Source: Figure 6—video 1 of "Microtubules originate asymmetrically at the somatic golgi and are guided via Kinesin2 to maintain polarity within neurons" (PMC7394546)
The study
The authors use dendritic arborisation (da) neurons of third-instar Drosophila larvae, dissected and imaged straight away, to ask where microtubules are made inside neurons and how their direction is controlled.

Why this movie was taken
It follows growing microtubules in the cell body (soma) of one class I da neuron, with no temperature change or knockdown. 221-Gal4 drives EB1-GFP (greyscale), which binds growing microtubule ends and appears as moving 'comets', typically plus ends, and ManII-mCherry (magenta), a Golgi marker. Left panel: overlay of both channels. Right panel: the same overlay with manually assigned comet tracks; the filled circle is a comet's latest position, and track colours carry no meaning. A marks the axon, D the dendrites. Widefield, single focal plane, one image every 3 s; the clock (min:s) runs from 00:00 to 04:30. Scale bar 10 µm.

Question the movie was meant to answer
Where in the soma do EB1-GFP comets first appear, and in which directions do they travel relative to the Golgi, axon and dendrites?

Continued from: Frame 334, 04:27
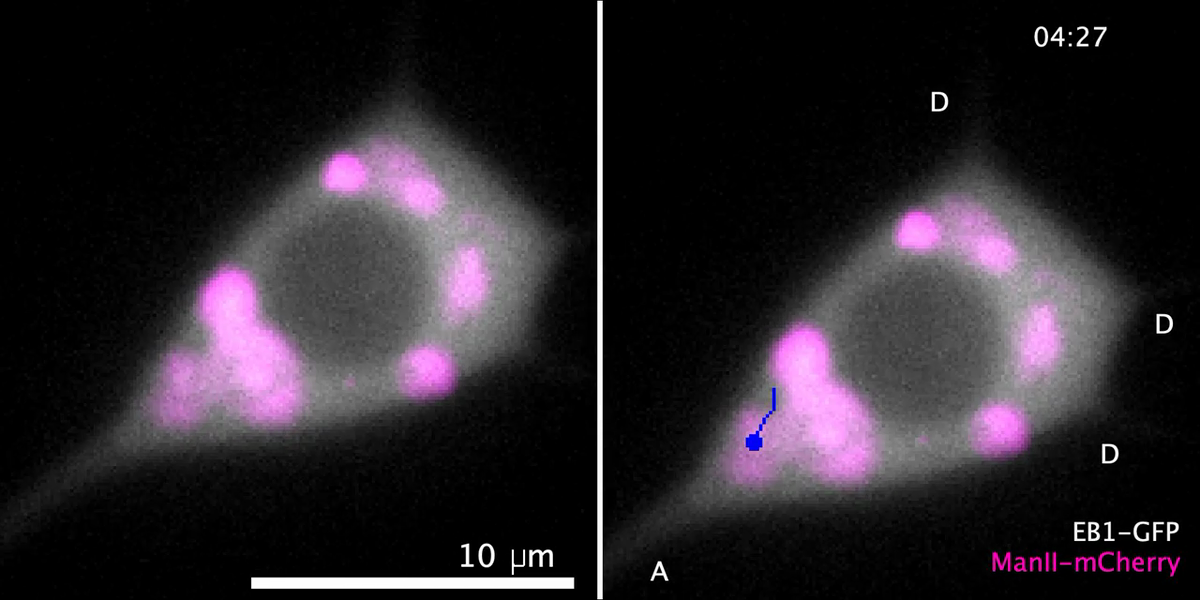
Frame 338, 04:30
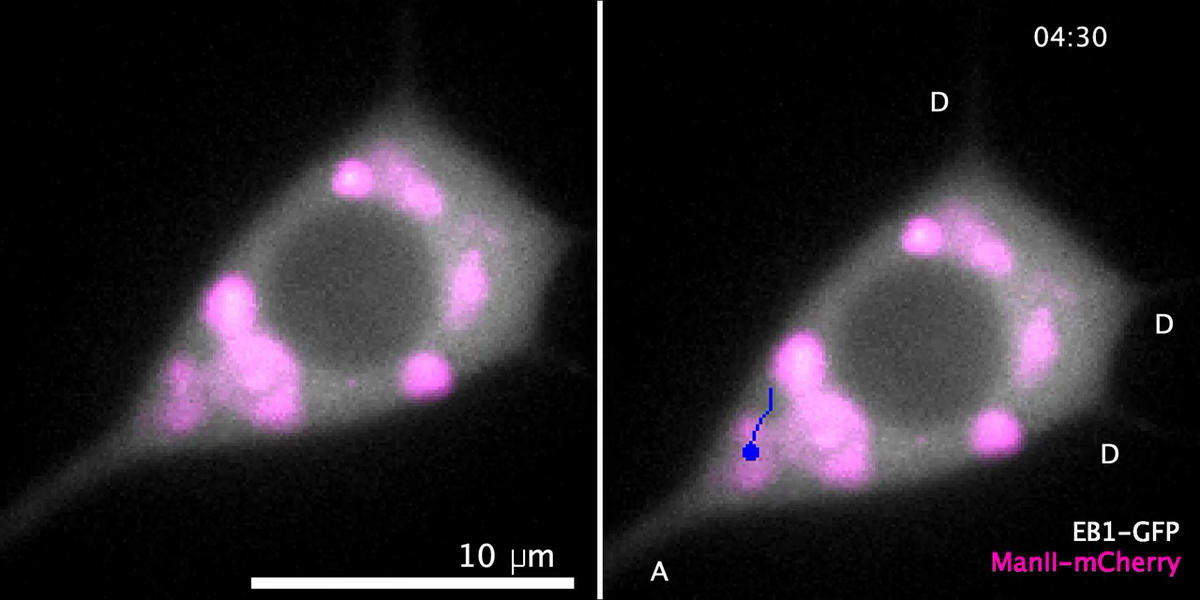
The soma ends the movie with one marked microtubule still growing toward the axon. Its plus end advances only about 0.3 µm in these 3 s (roughly 0.1 µm/s) and overlaps the faint axonward Golgi element, short of the axon entrance. No new end is marked. The Golgi outlines sharpen slightly and the EB1-GFP-rich centre near the uppermost dendrite reappears, supporting a focal cause for the earlier blur and apparent merging.

Across the movie, growth starts repeatedly beside a few Golgi elements, including three times at that EB1-GFP-rich one, though some ends start 1–2 µm from visible Golgi. The Golgi fills so much of the soma that starts within 1 µm of it are expected anyway; an excess shows only against the brightest Golgi. About three quarters of tracked ends move axonward and several reach the axon's base, whereas those heading dendriteward are lost before or at the mouths. Golgi-linked nucleation fits, and other work finds γ-tubulin at somatic Golgi in these neurons (PMC11128279). Growth guided along existing microtubules would probably explain the direction, but regrowth remains possible and a single focal plane could hide starts and entries.

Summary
The soma grows microtubules within a cell body that joins two arrays, which other work finds plus-end-out in axons and mostly minus-end-out in mature dendrites, without an active centrosome (PMC3271965). EB1-GFP marks the growing ends and ManII the scattered Golgi elements around the nucleus. Growth starts throughout the movie, with more marked ends at 00:03 (nine), 01:27 (six) and 02:21 (five) and lulls at 01:57 and 03:36. Focal drift probably contributed to the first lull but less to the second.

Ends typically grow at 0.1–0.2 µm/s. About three quarters move axonward, and several reach the axon's base (two by 00:27, then 00:39, 01:27, 02:30, 04:15). The rest grow dendriteward, notably at 00:00–00:45 and 02:33–03:12, but all are lost before or at the dendrite mouths. Starts recur beside particular Golgi elements: three at the EB1-GFP-rich one near the uppermost dendrite (01:30, 02:06, 03:54) and three at the one near the lowest dendrite (00:18, 01:27, 02:15). Golgi-linked nucleation would fit, and γ-tubulin is reported at somatic Golgi in class I neurons (PMC11128279); growth guided along existing microtubules, as kinesin-2 does at dendrite branch points (PMC5940173), would probably explain the direction. Regrowth of stable microtubules would look similar.

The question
The movie answers partly. Most comets first appear within about 1 µm of Golgi elements, often repeatedly (00:33, 01:30, 02:06, 02:15, 03:54), but others start roughly 1–2 µm from visible Golgi (00:36, 01:36, 02:30, 02:36, 03:12, 04:03). Golgi and its blurred halo cover so much of the soma that evenly spread starts would give almost the same count (30 of 35 starts, about 28 expected). Only the brightest Golgi shows an excess (24 starts within 1 µm, about 16 expected), and three starts at one element could also arise by chance. Direction is clearer: most tracked comets move toward the axon (01:36, 04:00, 04:30), including several that start on the dendritic side. Some move dendriteward, including one from the long Golgi element (02:33–03:12), and none visibly enters a dendrite. The movie cannot separate nucleation from regrowth. Manual tracks, faint comets and one focal plane could also hide starts or entries, and this is one neuron.

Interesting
1. Compact, round Golgi elements often carry an intense EB1-GFP centre that long elements mostly lack (02:33, 04:00). Perhaps only some stacks hold nucleation machinery. Confidence is moderate for the pattern but low for the cause, since bleed-through or overlap could contribute. Test: image tagged γ-tubulin with EB1 and Golgi in 3D, include single-label controls, then deplete γ-tubulin.

2. Dendriteward ends reuse the margin route to the middle dendrite (00:06, 00:45, 02:54, 04:18); one is lost at its mouth and the others short of it. Stable tracks may guide them and a local barrier may end growth, protecting dendrite polarity. Confidence is low to moderate, with few events. Test: fast volumetric imaging of EB1 with labelled microtubules, and depletion of candidate depolymerases such as kinesin-13.

3. Small ManII puncta travel between soma and neurites. One appears in the uppermost dendrite at about 02:24 and moves about 1.6 µm to its base by 02:42, then stalls; another jumps to the axon entrance at 03:21 and returns to the axon-side cluster by 03:54. The Golgi element near the lowest dendrite also slides back and forth (03:00–04:00). They could be transport carriers or Golgi outposts, with opposing motors preventing net export. Confidence is moderate for the movements but low for identity and cause. Test: faster ManII imaging with a second Golgi marker, plus kinesin or dynein knockdown.

